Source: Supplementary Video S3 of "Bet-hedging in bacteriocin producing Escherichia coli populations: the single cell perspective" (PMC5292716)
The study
The authors use time-lapse microscopy to follow Escherichia coli carrying plasmids for colicins, toxins that kill closely related bacteria, and track production of the toxin in single cells as they multiply. Strains carrying colicins A, E2 or E7 are compared with a control lacking a colicin operon.

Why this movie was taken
It shows the colicin E7 strain without an added inducing agent. E. coli MG1655 carries pBR322-ColE7 (the colicin operon) and pUA66-ColE7, a low-copy reporter in which the colicin E7 promoter drives GFPmut2. Green therefore reports colicin E7 promoter activity, used as a proxy for colicin expression; the grey image appears to be phase contrast. Cells grow as a monolayer on an M9-glucose agar pad with ampicillin and kanamycin at 37 °C, under a 100x oil lens. Single panel. Images were recorded every 10 min; some movie frames may be repeats. No clock or scale bar is printed.

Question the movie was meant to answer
How is reporter fluorescence distributed among the cells and over time as the population grows, and how do the cells look and divide?

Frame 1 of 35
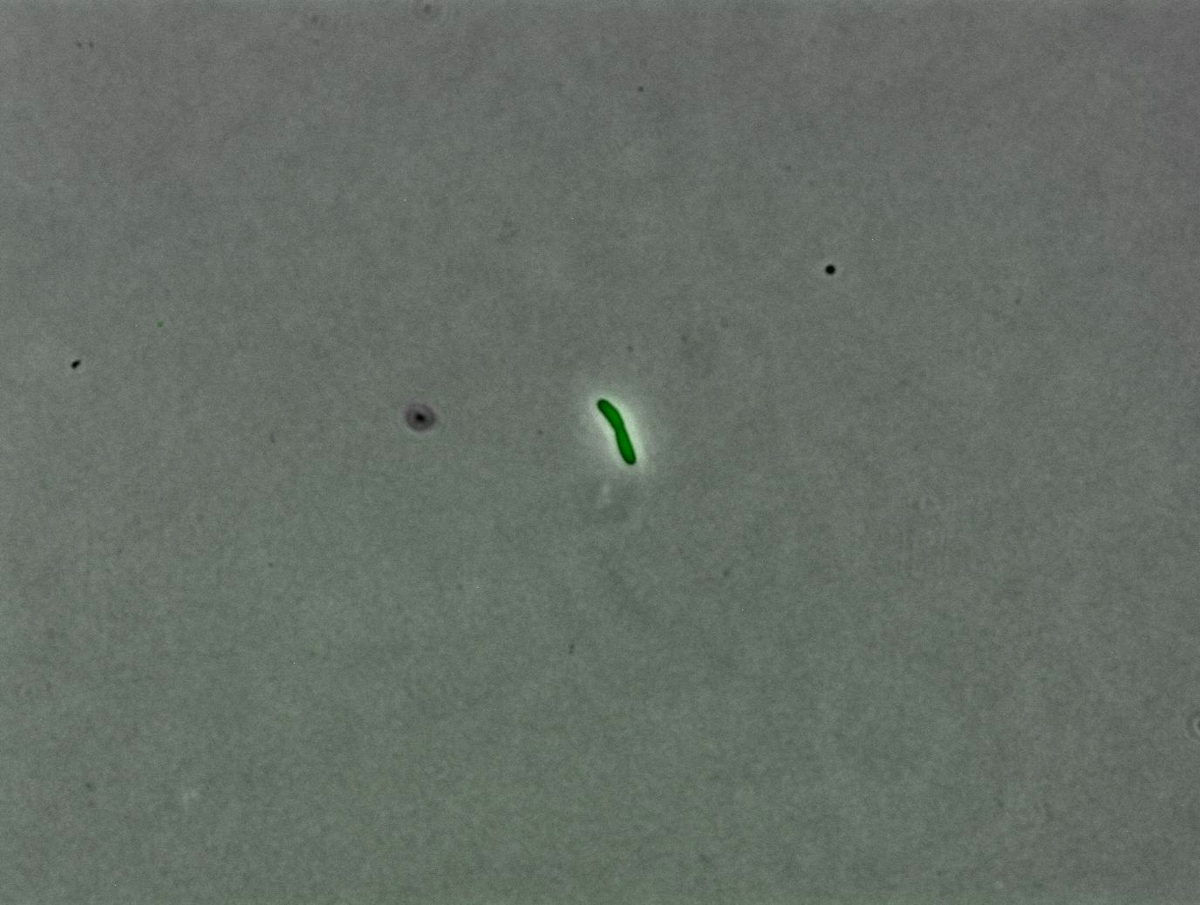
The founder of this colony is a single E. coli cell that is probably close to dividing. It is long, with a slight kink and narrowing near mid-cell where a septum would form. It carries the colicin E7 operon, which in other work encodes a DNase toxin, an immunity protein that shields the producer, and a lysis protein that releases the toxin and usually kills the cell. Because release is so costly, LexA normally holds the promoter nearly silent. DNA damage activates RecA, LexA cleaves itself, and the promoter opens as part of the SOS response.

With no inducer added, any strong firing here would have to come from spontaneous events, such as a stalled replication fork. The experiment asks whether descendants share one expression level or whether a few switch on strongly.

The founder already contains GFP, spread evenly along its length, as expected for a freely diffusing protein. GFPmut2 is stable, so this signal sums past promoter activity and may include protein made before mounting. It could reflect basal leakage through LexA or modest earlier induction, and one cell without a reference cannot separate these. The smooth, intact, phase-dark body gives no sign of lysis.

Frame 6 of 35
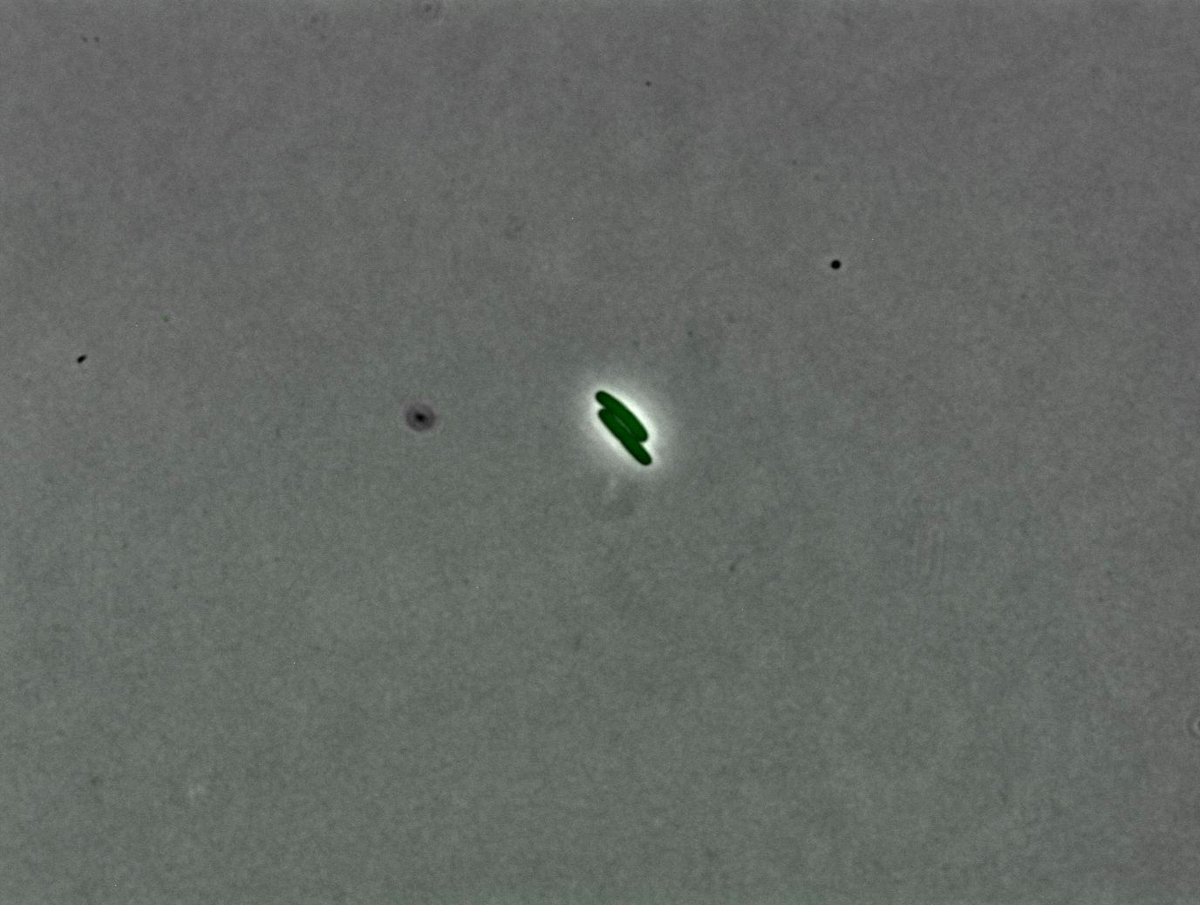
The founder has finished dividing, and both daughters are growing without visible colicin induction. The mid-cell constriction deepened into a septum, confirming that the narrowing was a division site. The new poles then slipped past each other, and the daughters now lie almost side by side. End-to-end growth against the agar's resistance probably buckled the pair at this weak joint, and adhesion between cells may help hold them together. Each daughter is now about as long as the founder was, and total cell area has doubled in about 50 min if every frame is a new exposure, plausible for glucose minimal medium.

GFP has dimmed similarly in both. Mean signal fell by roughly 40% while cell area doubled, so total GFP did not fall and may have risen slightly. Dilution of stable inherited protein by growth is therefore enough to explain the dimming, with at most a little new synthesis, and bleaching need not be invoked. The founder's brightness was probably largely carried over. The background flickers between exposures, so single-frame changes mean little. Prompt division argues against a strong SOS response, in which SulA blocks septation.

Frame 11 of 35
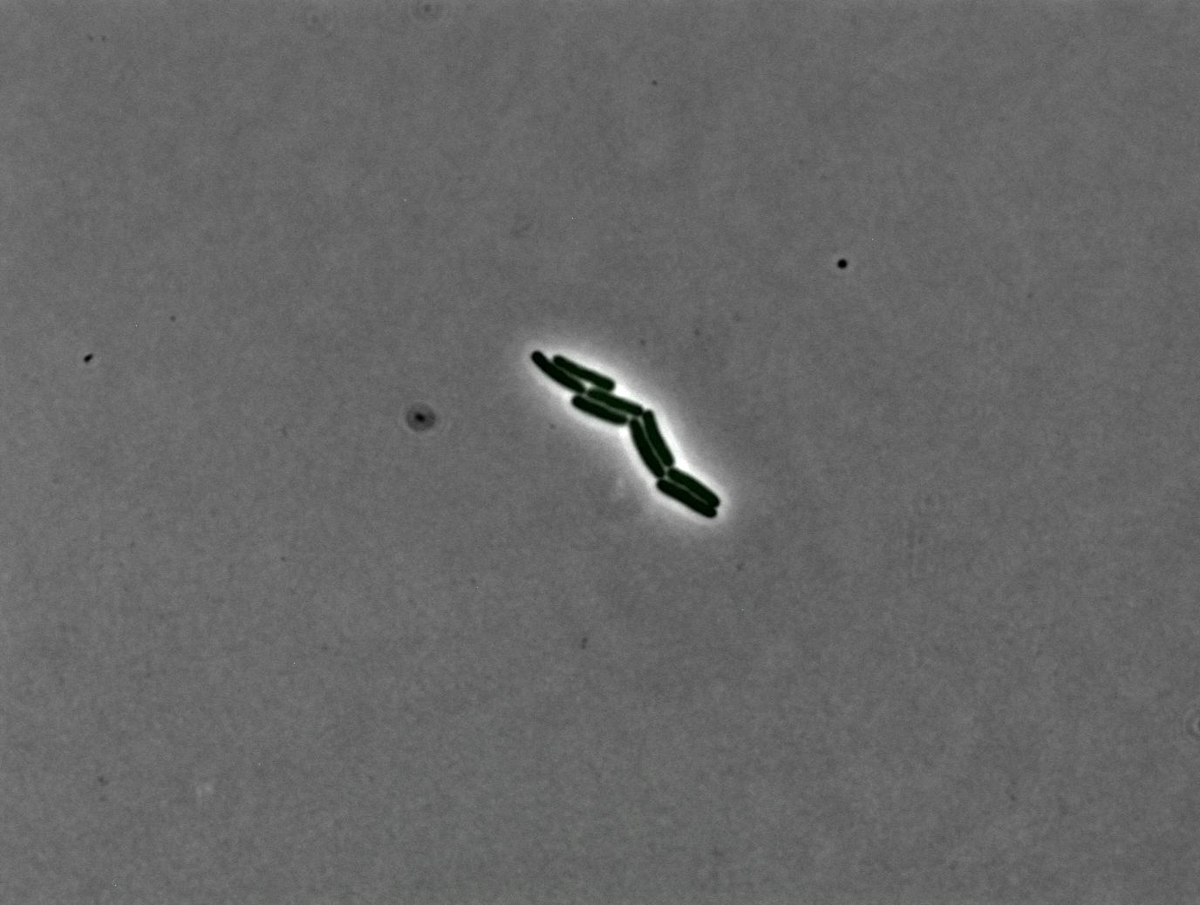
The lineage has moved into rapid, nearly synchronous growth with the colicin E7 promoter apparently quiet. Both daughters divided, one slightly before the other, and all four granddaughters then divided, giving eight cells. Total cell area rose about 3.4-fold, a doubling time near 28 min if every frame is 10 min apart. That is faster than in the first interval, probably because the founder was recovering from lag, but also fast for plain M9-glucose, so the medium may be supplemented or the spacing longer.

The cells push along their shared axis, and the young joints bend and slip, staggering the paired rows.

GFP falls in all eight alike, with no bright outlier. Mean signal dropped about threefold while cell area grew about 3.4-fold, leaving total GFP roughly unchanged. The fall is therefore what growth alone would do to a stable inherited protein. Small steps between frames follow the flickering background and carry no biology. The faint remainder could be basal leakage or residual carryover. Uniformly short, intact cells show neither SOS filamentation nor lysis.

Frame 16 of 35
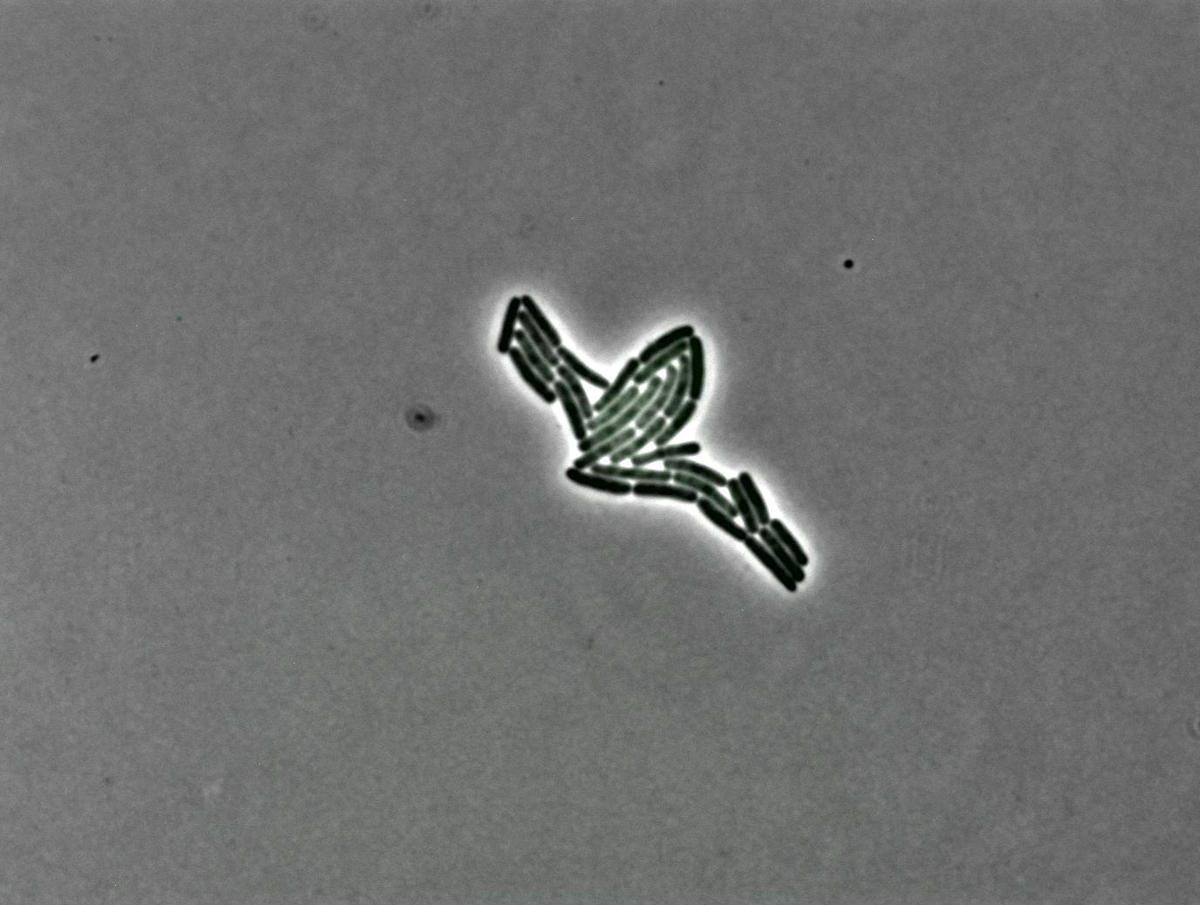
The colony is still in exponential growth and shows no clear colicin burst, while its chain of cells buckles into a two-dimensional sheet. The eight cells divided almost together to about 16, then reached roughly 35 to 40. Just over two doublings in five frames means about 23 min each at 10 min spacing, so growth has not slowed, and richer medium or longer real spacing remains likely.

Elongating cells first slid past the central joint. The middle of the colony then bulged sideways into a leaf-shaped patch of aligned rods lying across the original axis. Growth pressure probably exceeded what the chain could bear against agar friction, and steric contact keeps neighbours parallel.

Cells inside this patch look paler and slightly more fluorescent. Because the paleness follows packing, phase-contrast shading and neighbours' stray light could explain it, though modest expression cannot be excluded. All remain short and intact, without filamentation or visible lysis.

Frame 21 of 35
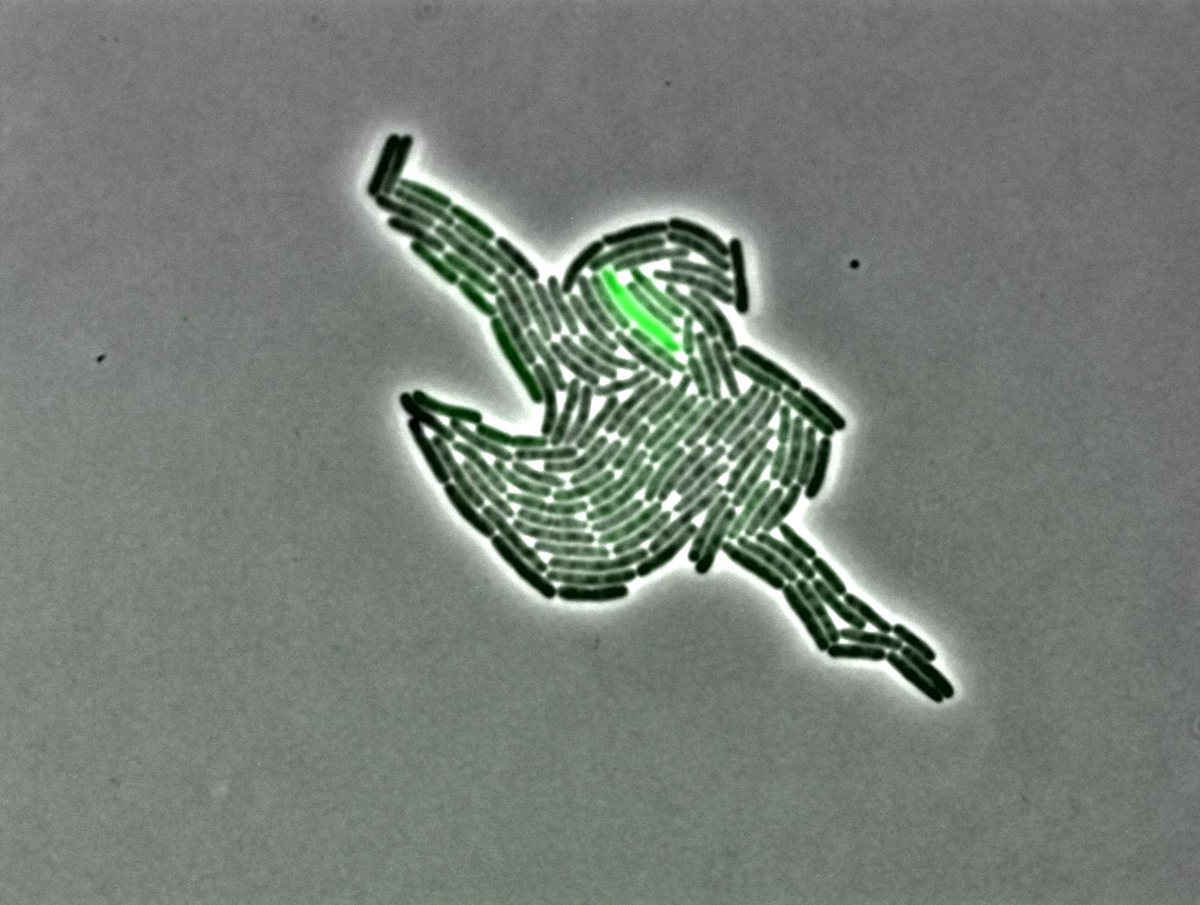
One cell has now fired the colicin E7 promoter strongly while its close kin stay near baseline, the first clear burst in this colony. It lies inside the upper lobe, slightly brighter than its neighbours at first, then distinct, then intense within about two frames. GFPmut2 matures within minutes, so this probably marks recent derepression. The cell is about twice its neighbours' length with no clear septum, as expected if spontaneous DNA damage triggered SOS, cleared LexA and let SulA block division. Damage itself is not visible, and the cell remains intact.

A second, weaker response began earlier in an edge cell of the upper arm. That cell divided, and its descendants keep raised GFP and near-normal length, suggesting a brief or partial induction passed on and diluted. Being outside the pale, packed interior, it is not explained by shading.

The rest, probably 150 to 200 cells, kept doubling every 20 to 25 min at the nominal spacing, filling gaps between lobes. The general haze rose with the background, so it is weak evidence for colony-wide induction.

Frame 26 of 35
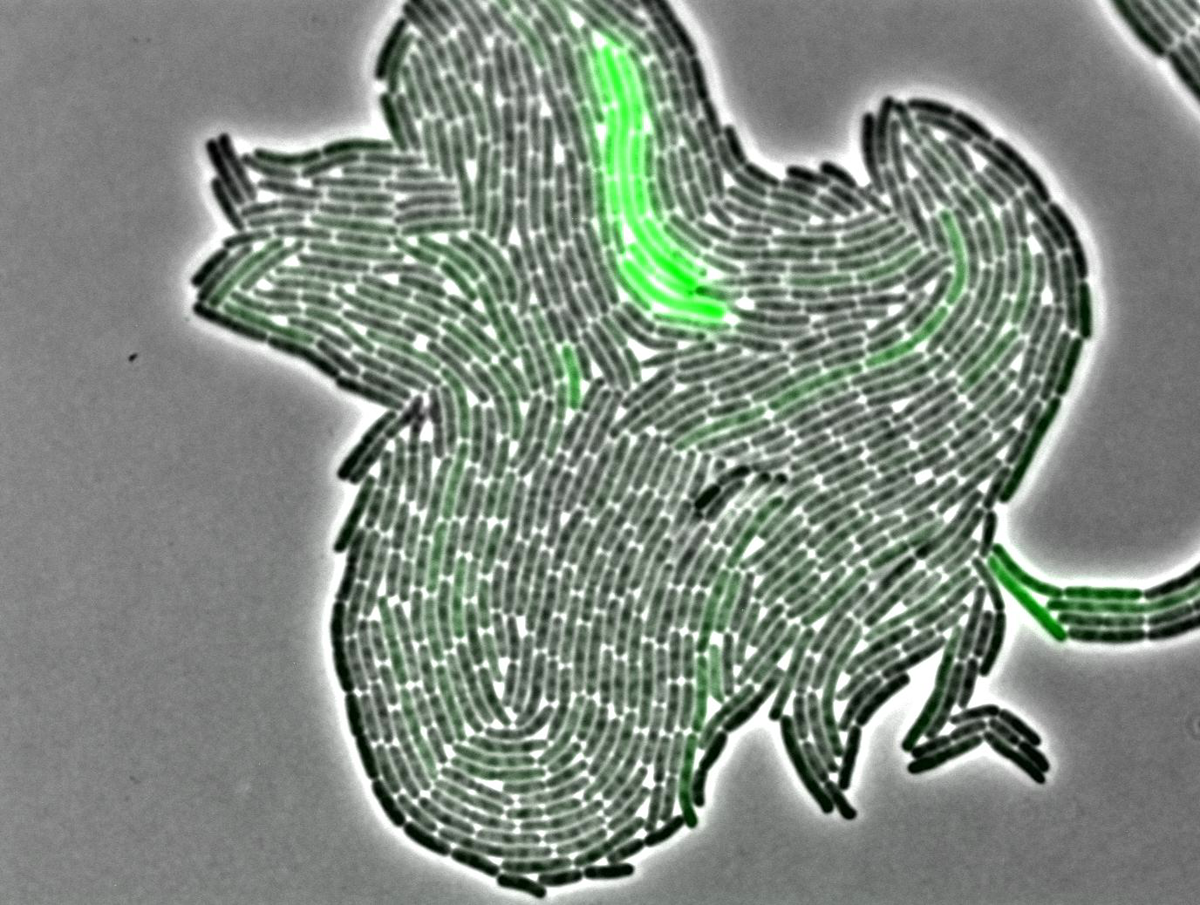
The strongly induced cell has become a lineage: it keeps growing and has not lysed, although part of it divides late. The brighter cell and adjacent, probably sister, cells lengthened into a curved band holding roughly a dozen cells' worth of bright length. Files on its flank show ordinary septal gaps, but the brightest core file runs for about three neighbour lengths with no clear gap. This fits a mild SOS response in which SulA delays septation in the strongest producers, though glare inside the band could hide faint septa. The band's growth roughly matches the colony's, so inheritance explains it better than neighbours switching on. Two or so doublings should dilute stable GFP several-fold, so persistent brightness suggests continued promoter activity, though display saturation may hide dilution. Promoter firing need not mean release: in other work on colicin E7, CsrA restrains translation of the lysis protein (PMC4353708).

Weaker streaks of kin along aligned files suggest smaller, inherited pulses. A cell pair near the centre has just brightened. An incoming neighbouring colony already had raised GFP before near-contact.

Growth pressure has merged the lobes and probably pushed a few phase-dark interior cells out of the monolayer. The earlier haze vanished with the background, so it was not colony-wide induction.

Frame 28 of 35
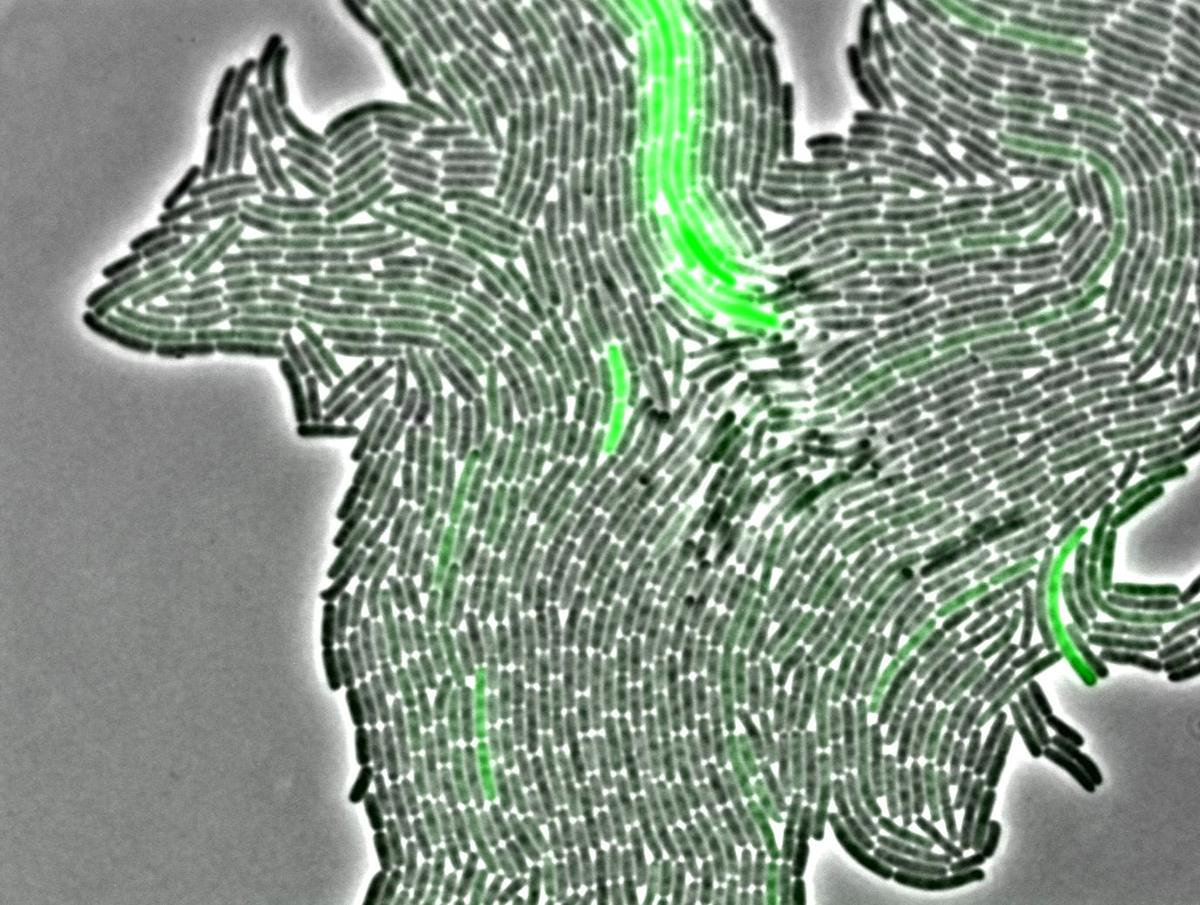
The colony is buckling into a second layer at its centre, while colicin E7 promoter activity stays confined to a few lineages. Compressed interior cells have tilted or climbed over each other: the small phase-dark group seen earlier grew slightly, then spread abruptly into a broad disordered patch containing short and round profiles, probably rods seen partly end-on. These cells are dark rather than pale, so crowding explains them better than lysis.

The central pair brightened steadily while its total length grew about 1.7-fold, so new GFP synthesis must have outpaced dilution. Both cells rose together, suggesting that induction began in their mother or from a shared inherited state. A weaker file in the lower lobe also brightened.

The original bright lineage still grows intact, and its long core file now shows clear septal gaps, giving cells only slightly longer than their neighbours. Strong producers therefore divide late rather than not at all. Brightness now differs among them, perhaps from uneven promoter shutdown. The neighbouring colony's bright cells have lengthened, bent and brightened on contact, but their earlier GFP argues against contact as the initial trigger.

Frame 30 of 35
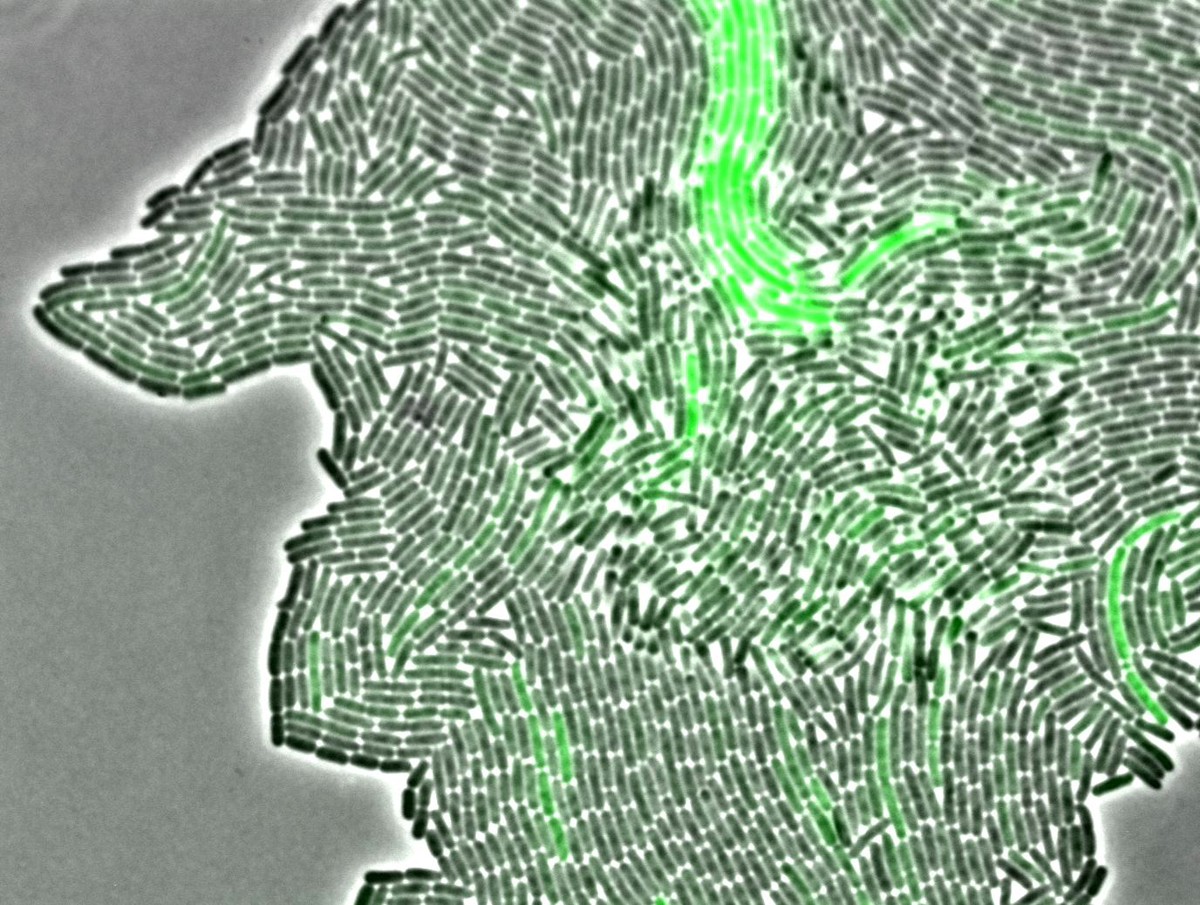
The colony is rapidly turning from a monolayer into a bilayer at its centre, while strong colicin E7 promoter activity remains confined to a few lineages. The disordered patch enlarged several-fold in two frames, far more than one doubling allows, so its front must be recruiting monolayer cells. Growth pressure probably lifts confined cells once it exceeds the hold of agar and adhesion. Many patch cells look moderately more fluorescent, but stacked cells add their GFP, so this is weak evidence for wider induction.

A new burst is clearer: beside the tip of the original bright lineage, a faint streak became an intense curved cell or short file within one frame. Nearness could suggest a signal from the producers, but most of their neighbours stay dim.

The central pair looks shorter and dimmer, probably displaced or partly covered. Elsewhere, weak files lengthen and split, as expected for inherited GFP. Bright cells show no clear lysis, though stacking could now hide isolated deaths.

